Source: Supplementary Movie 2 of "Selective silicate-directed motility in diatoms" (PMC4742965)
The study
The authors film the raphid pennate diatom Seminavis robusta, a unicellular biofilm-forming alga that glides on surfaces, and test how dissolved silicic acid (dSi), which it needs to build its cell wall, affects its movement. Small aluminium oxide particles (beads) loaded with dSi, or left blank, are placed among the cells.

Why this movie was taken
It is the control without dSi. Cells of strain F2-31B, grown to stationary phase and then kept 3 days in low-silicon medium, are exposed to a blank bead prepared with water only. Single panel, inverted light microscope; no fluorescent marker is mentioned, and the image is grey on a dark background. The on-screen label reads "Control bead"; the bead is the large irregular object near the centre. Recorded for about 10 min, nominally 1 frame per s (about 300 of the file's 600 frames are distinct, so about 2 s per distinct frame); playback 50 times real speed. Printed clock in min:s, 00:00 to 09:58. Scale bar 50 µm.

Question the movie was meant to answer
How do the starved cells move in the presence of a bead without dSi, and does their distribution around it change or stay the same over the recording?

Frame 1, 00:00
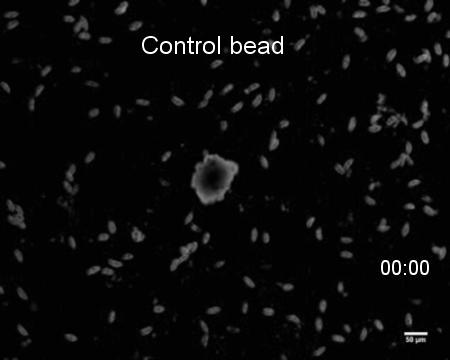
The system is a population of *Seminavis robusta*, single-celled diatoms living on a surface, each enclosed in a silica wall. In raphid diatoms generally, a slit in that wall, the raphe, lets the cell secrete adhesive mucilage strands; in the prevailing model, actin and myosin beneath the slit drive these strands backward, so the cell glides roughly along its long axis and can reverse. Silicic acid is taken up through membrane transporters and polymerised into new wall before daughter cells separate, so silicon shortage typically stalls the diatom cell cycle. These cells have had three days of low silicon and are probably largely arrested, but arrest need not stop gliding.

The blank bead offers an obstacle and an alumina surface but no loaded dSi, so it tests whether cells gather without that cue.

At the start, the cells, roughly 25–30 µm long, lie scattered with no common orientation. Most are single, while some touch in pairs or small clumps, which could be adhesion, chance encounters or unseparated sisters. The densest patch, a few cells mixed with irregular material that may be debris or empty walls, lies well away from the bead, and the bead's rim, about 105 µm across, carries no obvious crowd of cells. The distribution is therefore patchy but not bead-centred; one frame cannot show which cells are moving.

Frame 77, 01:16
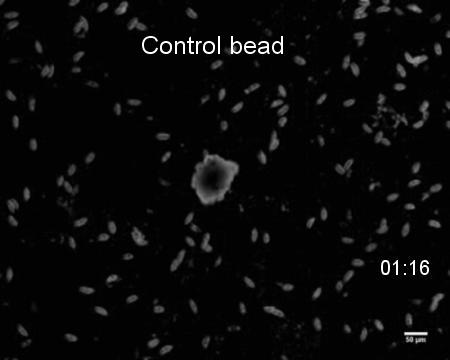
The starved cells are still gliding, so three days of low silicon has not shut down their motility machinery, but only a minority use it at first: over any 10 s, roughly a third shift by more than about 5 µm. The movers cover several cell lengths in different directions, while the bead, the fine debris and neighbouring cells such as a V-shaped pair stay fixed. This argues against a current and fits raphe-driven traction. The stationary majority may be paused, firmly stuck or dead.

Several clumps prove loose. The chain below the bead and a cluster near the dense patch mostly break up, while new contacts form elsewhere, including a short row of cells above and to the right of the bead. Such quick exchange suggests that many contacts are chance encounters with weak adhesion rather than unseparated sisters. Cells also enter and leave the dense patch, exposing static irregular material, probably debris or empty walls.

No cells collect at the bead's rim, so this much movement yields redistribution without visible attraction to bare alumina so far.

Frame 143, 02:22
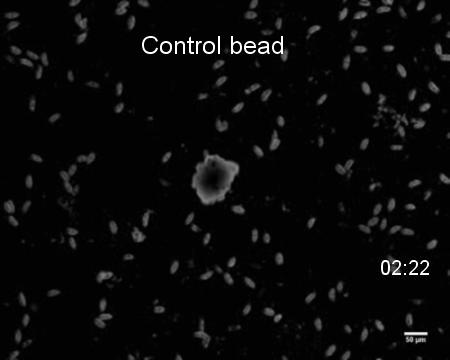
The starved cells keep gliding and exchanging neighbours, and motility is spreading rather than fading: close to half of them now shift within 10 s, against about a third at the start. The row above the bead has largely dispersed and a looser group has formed farther out, below the static debris, where pairs overlap and part within about 10–20 s. Contact therefore rarely holds a cell, which fits weak, quickly released mucilage adhesion. The V-shaped pair remains fixed, but cells beside the debris that had stayed in an arc rearrange after about 02:00, so at least some "stationary" cells were only paused.

One encounter tests the bead directly. A cell reaches its upper left edge near 01:49 and slips out of sight beneath it, then a cell emerges at the lower right by 02:11 and is clear by about 02:15. This is probably the same cell passing under the bead at a few µm/s, though the crossing is hidden. Bare alumina apparently did not retain it, and no crowd builds at the rim.

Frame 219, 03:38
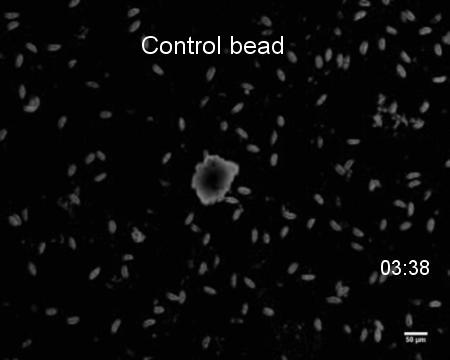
The starved cells keep gliding, mixing the population without carrying it in any shared direction. The loose group below the debris overlaps into pairs by 02:35, then spreads, and the arc of cells left of the bead thins to expose static material. An end-to-end row of three cells at 03:25 is gone 13 s later, again consistent with easily broken contacts. Another cell touches the V-shaped pair at 02:35 and leaves without shifting it, suggesting that the pair is firmly attached.

About half the cells, including several just below the bead, keep both position and orientation at any time, so motile and resting, stuck or dead cells coexist.

Cells use the space under the bead again. The one that probably emerged at the lower right stays close to that spot until about 02:47 before moving on, an ordinary pause or weak adhesion. A second visitor slides beneath the left flank and is hidden by about 03:23; from about 03:28 a cell pushes out at the lower right. That is too soon for one cell crossing at the usual speed, so another may already have been underneath. With a further cell waiting just outside, these are too few to show attraction.

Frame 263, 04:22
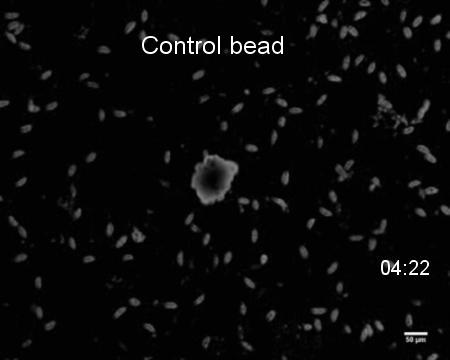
The starved population still spreads and remixes without gathering at the blank bead. Of the cells at its lower right at 03:38, one glides outward and is away by about 03:55, while its neighbour turns in, slips beneath the rim between about 03:43 and 03:49 and has not reappeared by 04:22. Others later stop just beyond that side, but the visible rim is bare at 04:22. Alumina without dSi draws no crowd, though the bead can hide a cell for at least half a minute, by holding it or because it simply rests there.

Individual tracks show two kinds of movement. One cell leaves the debris patch and glides along its long axis at roughly 3 µm/s until about 04:00, as raphe traction would predict. Below the patch, what is probably a single cell swings from lying across to nearly upright within about 15–20 s, hardly shifting position, then stays put. *Seminavis* is known to pivot about one end while only partly attached [PMC11962607], which would let a cell reorient without a long turn.

The V-shaped pair is touched again around 04:15 and stays fixed, as do several cells below the bead.

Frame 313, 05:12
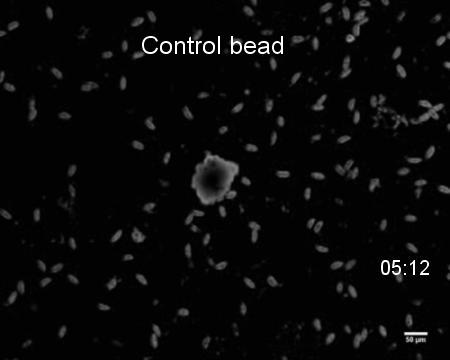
The starved cells keep gliding and regrouping, but some contacts now last longer than the brief ones I stressed earlier. At the right end of the debris, several cells gather by about 04:39 and slide across one another into a crossed cluster that persists at 05:12. Another cell settles beside the fixed V-shaped pair by 04:47 and stays. Sticky mucilage, or debris hindering movement, could prolong such contacts, while a chance pause would look the same.

The cell that had probably pivoted below the debris was only paused: it appears to leave along its new long axis at 2–3 µm/s, then slows after about 04:47. Reorienting and then gliding fits raphe traction and would give it a new heading.

At the bead, a cell pushes out from beneath the lower right rim at about 04:41, close to where one had slipped under at 03:49, so it is probably the same cell after some 50 s underneath. It does not leave but turns along the edge and still lies against the rim at 05:12. Another waits just outside, and a third skirts the underside and glides on to a resting cell below. Bare alumina can apparently delay a visitor, but no crowd follows.

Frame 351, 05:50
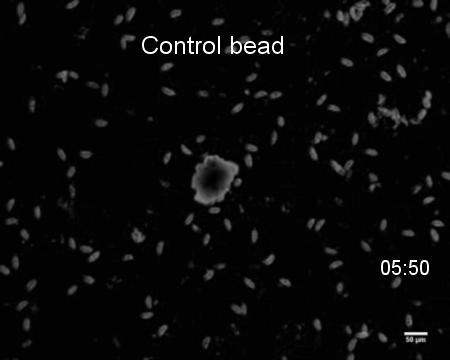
The longer contacts of the last interval come apart, so even these appear reversible. The crossed cluster at the debris splits within about 6 s, leaving one cell at the tip of the debris strand. That cell holds its place through 05:50 as others glide into the debris or line up nearby, so the debris may hinder or snag cells. The cell beside the V-shaped pair leaves by 05:18, and others approach until one overlaps the left arm at 05:50. The pair does not budge, again suggesting firm attachment.

The bead now has its busiest surroundings so far. The lower-right visitor slides under the edge, still showing through the margin until about 05:27, and vanishes. A different cell comes up from below, docks at the underside around 05:15 and backs off after about 05:42. The cell just outside closes on the right rim by about 05:30 and stays, while another pushes beneath the lower left from about 05:37. About eight cells lie within 50 µm at 05:40, against one or two at the start. They come from different sides and some already leave, so brief holding by alumina or chance traffic could explain the group; whether it lasts is open.

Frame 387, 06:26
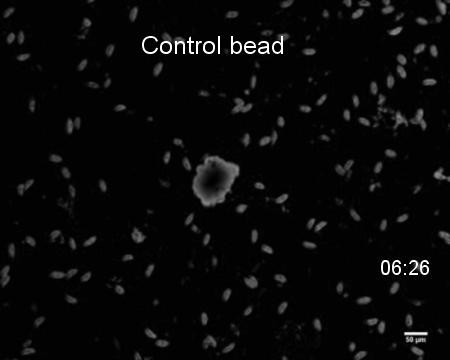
The group around the blank bead disperses again. The cell at the right rim slips off at about 06:04–06:08, after roughly half a minute in contact, and lies about a cell length and a half out by 06:26, so alumina or the nearby substrate held it for a time but not permanently. The one that pushed under the lower left is hidden by about 06:00; a cell then emerges at the left flank by 06:13, probably the same one, as another slides out of sight beneath the upper left edge. By 06:26 only three or four cells lie within 50 µm and the underside is bare. Arrivals are thus cancelled by departures, although at least one cell may remain hidden.

The V-shaped pair is crossed again: a neighbour overlaps the left arm at about 06:02, emerges below by 06:08 and glides away at about 3–4 µm/s. The pair stays put, so contact neither traps the passer nor dislodges the pair.

At the debris, a cell within it emerges by 06:02, and four cells briefly lie nearly parallel beyond it around 06:20 before spreading, probably by chance. A cell persists at the strand's tip, where another overlaps it by 06:20, supporting local snagging or stickiness there.

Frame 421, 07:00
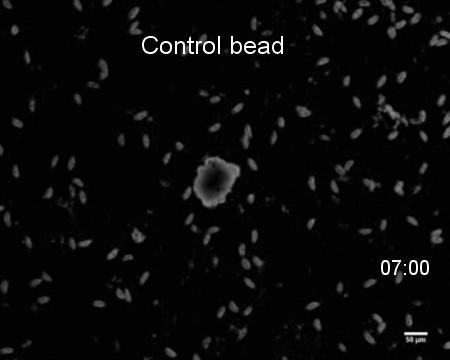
The starved cells can still reverse gliding direction. A cell approaches the V-shaped pair's base and slows as it meets it around 06:43–06:49. It then backs away with its long axis little changed, reaching a nearby fragment by 07:00. Reversal is one of the standard moves of *Seminavis* [PMC11962607]. Here contact may have triggered the switch, but a spontaneous reversal would look the same. The pair again stays put.

The debris hinders cells selectively. One cell enters from above by 06:32, works through its left side and leaves below by 07:00. Another glides under the debris, then halts from about 06:49. The strand-tip cell remains while its overlapping neighbour detaches by 06:37, so snagging or adhesion varies between cells.

At the bead, what is probably one cell slips from the upper left flank to the lower left at about 2 µm/s on average, suggesting that alumina can be skirted without arresting gliding. Two cells lie just off the right side, but no crowd forms around the rim. The bead itself, motionless until after 06:10, has crept about 6 µm relative to the debris by 07:00; cells wedged beneath it may be pushing it, which is a guess.

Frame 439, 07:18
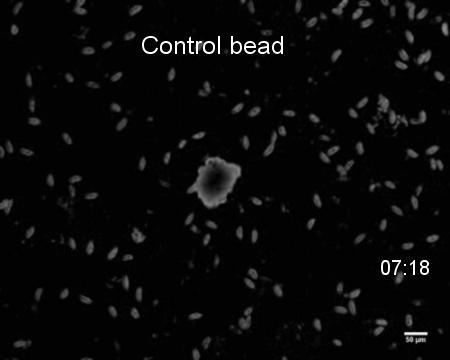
The starved cells are changing heading by turning almost on the spot, then gliding off along the new axis. A cell beside the bead's upper right swings between about 07:03 and 07:06, then leaves outward at roughly 4 µm/s. Below the debris, what is probably the halted cell turns by 07:03 and departs at a similar speed. One end probably stays anchored by mucilage while raphe traction swings the other, though direct pushing or snagging could contribute.

Touching a fragment does not necessarily hold a cell either. One, probably the cell that reversed, leaves it and passes the V-shaped pair at 4–5 µm/s. The pair stays fixed, and the strand-tip cell remains at the debris.

At the bead's left flank, the waiting cell turns inward after about 07:12. Only its end projects by 07:18, so it has probably begun sliding beneath the overhanging alumina. With one visitor leaving and one entering, still no crowd forms.

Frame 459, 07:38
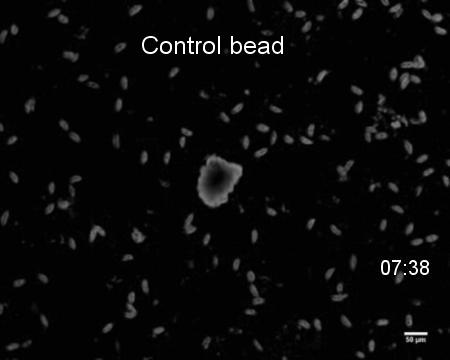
The starved cells are still sorting themselves by individual heading rather than toward the bead. Two touching cells below the debris patch part: one glides at a steady 6 µm/s or so to the debris's lower edge, brushing cells there and moving on, while the other heads the opposite way at about 4–5 µm/s until 07:28, then nearly halts. Such unequal tracks fit raphe motors and adhesion controlled cell by cell, without a shared cue or current.

Another cell leaves the top of the debris at 3–4 µm/s and joins cells crossing one another above it, so a loose group grows there while the strand-tip cell and the V-shaped pair stay fixed. One of two upright cells below the bead glides away late in the interval, so it had only been resting.

At the bead, the projecting cell end disappears by about 07:25, supporting entry beneath the alumina. As it goes in, the bead steps 3–5 µm away from it within about 10 s, while the debris keeps its place, so the cell probably pushed or tilted the bead. The cell has not clearly emerged, so it may have paused or be held there. The visible rim remains bare.

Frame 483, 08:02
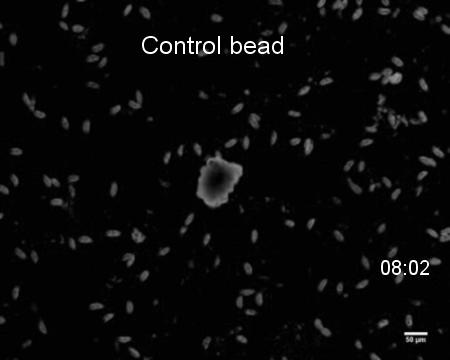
The starved cells show that even a long-lasting attachment can be released. The V-shaped pair below the debris, fixed since the start, comes apart: one arm holds while the other slides off from about 07:46 and is clear by 07:54. That arm was therefore held only for a time, not dead or permanently cemented. It looks longer than one cell by 08:02 because faint material from the V's base has moved some 20 µm with it, so it is probably towing a fragment stuck to its mucilage. A second V, left of and below the bead, is only a passing contact: two cells met there at about 07:32 and lie apart by 07:58.

Another cell leaves the debris at about 4 µm/s and stops beside the arm that stayed, while the strand-tip cell remains in place.

At the bead, a cell comes out from under the top rim at about 07:41 and is free by 07:46, possibly the one that went in at the left flank about 20 s earlier. Another slides beneath the upper right edge from about 07:50, with its end still projecting at the top at 08:02. A few cells lie just above, but no build-up follows.

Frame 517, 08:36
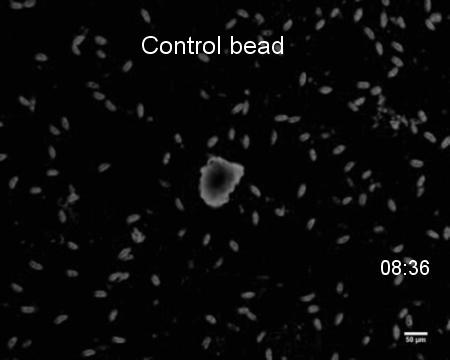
The starved cells keep turning encounters into departures, so crossing paths do not build lasting aggregates. Above the debris, overlapping cells pile up until about 08:13, then string out and are mostly apart by 08:36, again fitting quickly released adhesion. The strand-tip cell still holds its place; others reach the strand beside it, and one slips clear by 08:36.

The arm that slid off the pair below the debris drops its faint fragment by about 08:06, glides on until about 08:22, then turns and heads back. The other arm stays where it was throughout; the cell that had stopped beside it is the one that glides off, at roughly 2–3 µm/s.

At the bead, the end at the top withdraws, a cell slides under the upper left by about 08:16, and one emerges from the right rim around 08:23, gliding away at 3–4 µm/s; timing allows it to be the cell that went in at the upper right. A tip shows at the lower left from about 08:04 and pulls back under by 08:16. A cell just below the bead, at rest since 00:00, sets off at about 08:15, swings round and leaves. The visible rim is bare by 08:36, so bare alumina still gathers no crowd.

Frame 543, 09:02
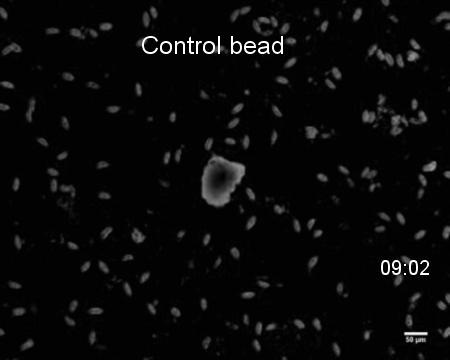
The starved cells keep breaking up and re-forming small gatherings, and these lie mostly at debris or other cells rather than at the bead. One cell glides along its long axis at a steady 5 µm/s or so to the debris's underside, arriving by about 08:58. Two others slide down its left edge and lie side by side by 09:02. Mucilage or simple obstruction may slow cells there. A strand neighbour still slips past the strand-tip cell and away after about 08:53 at roughly 3 µm/s, so passage remains possible. Below the debris, the arm left from the V-shaped pair turns by 08:49 and begins to glide, so both of its cells had kept working motility.

Above the debris, the cells that had strung out by 08:36 regroup into a touching arc by 08:58, which already loosens by 09:02; that dispersal was only temporary.

At the bead, a short row off its lower right around 08:45 spreads again by 08:58, with one member passing on outward. The bead has shifted about 5 µm to the right around 08:35–08:42, perhaps shoved by a hidden cell, since none touches it outside. A few cells wait just off the top, but the rim gathers no crowd, as expected without a dSi cue.

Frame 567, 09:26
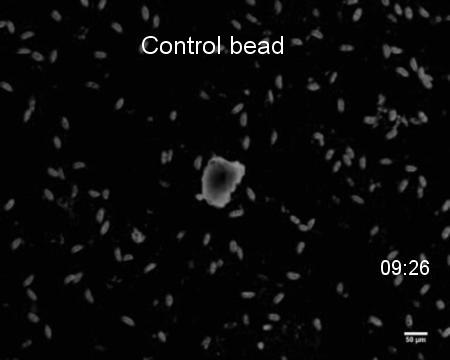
The starved cells again trade one gathering for another. Of the two cells lying side by side on the debris's left edge, one stays while the other glides off along its long axis at a steady 4 µm/s or so, so the debris had not trapped it. By 09:22 it nears a loose group forming between the debris and the bead. Two other members approach from opposite sides: one leaves a fragment to the left of the debris, the other comes from below, and they overlap by 09:26. Opposed headings argue against a current, and no shared target is evident, so chance crossings probably made this group. Above the debris, the loosened arc rearranges into a new overlapping clump, while the strand-tip cell still holds.

At the bead, a cell from above settles at the upper left flank by about 09:14, and another turns to lie just below the lower right rim. A cell that had waited above the upper right corner slides under it between about 09:19 and 09:26. A projection grows at the lower left from about 09:15, probably the tip of a hidden cell. These few visitors suggest slight delay at bare alumina, not recruitment.

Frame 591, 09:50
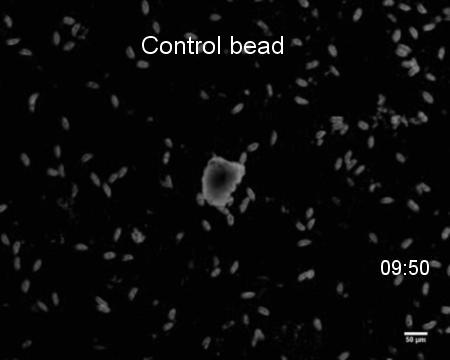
The blank bead again has more neighbours than in my recent notes, but partly because cells come out from under it. One pushes out at the underside from about 09:32 and a second at the lower right rim after about 09:44, so these were hidden visitors, not new recruits. Others come by separate routes. The cell at the upper left flank skirts the alumina to the lower left at about 3 µm/s. Two cells meet just above the upper right corner by 09:38, and one moves onto the rim by 09:50. The cell lying below the rim slips round to join another at the lower right, while one from farther below approaches slowly. Chance traffic plus brief holding by alumina or mucilage could explain this; whether it lasts is still open.

Elsewhere, similar clusters form without a bead. Two cells of the loose group glide up at about 3 µm/s, meet one coming down by 09:38, and lie stacked by 09:50. Another leaves the debris at roughly 5 µm/s and crosses cells in that group, which then part. The clump above the debris splits and new overlaps form, while the strand-tip cell holds.

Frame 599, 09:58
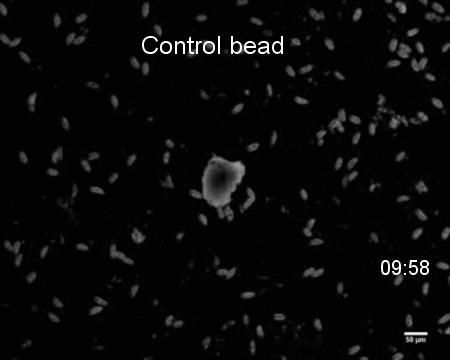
The starved cells are still gliding, turning and separating as the recording ends, so their motility outlasts these 10 min. Below the debris, one cell leaves the loose group along its long axis at about 5 µm/s, while another nearby swings from one tilt to the other after about 09:55 almost in place, again suggesting a pivot on mucilage. Above the debris, an overlapping pair opens into a V and starts to part; the strand-tip cell still holds.

At the bead, the upper right visitor disappears from the rim with no cell emerging outside, so it probably slid beneath the alumina. The lower left cell now points outward. A few cells remain bunched at the underside and lower right, and one from below draws nearer at about 2 µm/s. This late group is small, resembles clusters elsewhere and may not last. Overall, the blank bead gathered only individual, mostly passing visitors, as expected without a dSi cue, though slight retention by alumina cannot be excluded.

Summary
*Seminavis robusta* cells glide by raphe traction: in the prevailing model, actin and myosin drive secreted mucilage backward along a slit in the silica wall. Three days of low silicon had not stopped this motor. From 00:00 to 09:58 cells glided in varied directions, often at 2–5 µm/s along their long axis, while debris and some neighbours stayed fixed, which argues against a current. Motility spread with time: about a third of the cells shifted within 10 s at the start and nearly two thirds at the end, while the movers' own speed hardly changed. Cells paused, turned almost in place (by 04:22, 07:03) and probably reversed (about 06:45). Contacts mostly broke within seconds to a minute. The V-shaped pair held until about 07:46; one cell left then, the other after 08:40. Some cells never moved.

At the blank bead, cells arrived singly, rested at the rim for about half a minute, skirted the alumina or slid beneath it, in one case probably for some 50 s, and left. A group of about eight within 50 µm had formed by 05:40 and dispersed by 06:26; a similar one formed after 09:32, partly from cells emerging from under the bead. The bead stayed put until about 06:10, then moved in steps.

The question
The starved cells move actively but show no shared heading toward the bead. Their positions change constantly, yet no sustained bead-centred crowd forms. The visible rim is free of cells at 00:00, 04:22 and 08:36. The number within 100 µm stays near 8–12 throughout; the number within 50 µm starts at one or two and peaks at about eight at 05:40 and again at the end. In the companion dSi-bead recording, counting free cells in the same way, those within 50 µm rise from about 5 to more than 15 and those within 100 µm double.

The movie largely answers the question: strong attraction to blank alumina is unlikely. The final group is unresolved because recording stops, though the earlier one of similar size dispersed. Cells under the bead are hidden, and this is one bead.

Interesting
1. Motility rises during the recording. Over 40 s, about two thirds of the cells keep their place at the start and only about a quarter after 05:00. The dSi-bead recording shows a similar rise, so dSi is not needed for it. Recovery from handling, or a response to the microscope's light, are guesses. Longer recording before adding beads, at several light levels, would separate them.

2. The bead moves. After about 06:10 it shifts by roughly 16 µm, while nearby debris keeps its place, so stage drift is excluded. One step of 3–5 µm coincides with a cell sliding under its left flank (about 07:20); another (about 08:35–08:42) has no visible cell at the rim. Cells beneath may push, tilt or roll it. The movement is clear; the cause is a guess. Side-view or confocal imaging, and beads without cells, would test it.

3. Long rests end. A cell just below the bead holds its position for over eight minutes and sets off at about 08:15, while one above and to the right of the bead never moves. Immobility may therefore mix reversible adhesion with death or permanent attachment. Viability staining with long single-cell tracking would separate them.

4. Turning almost on the spot precedes some departures. *Seminavis* and other raphid diatoms are known to pivot about one end while only partly attached [PMC11962607]. I am moderately confident of the turns, less of the attachment here. Fast, high-magnification imaging with labelled mucilage, with and without actin inhibitors, would test it.

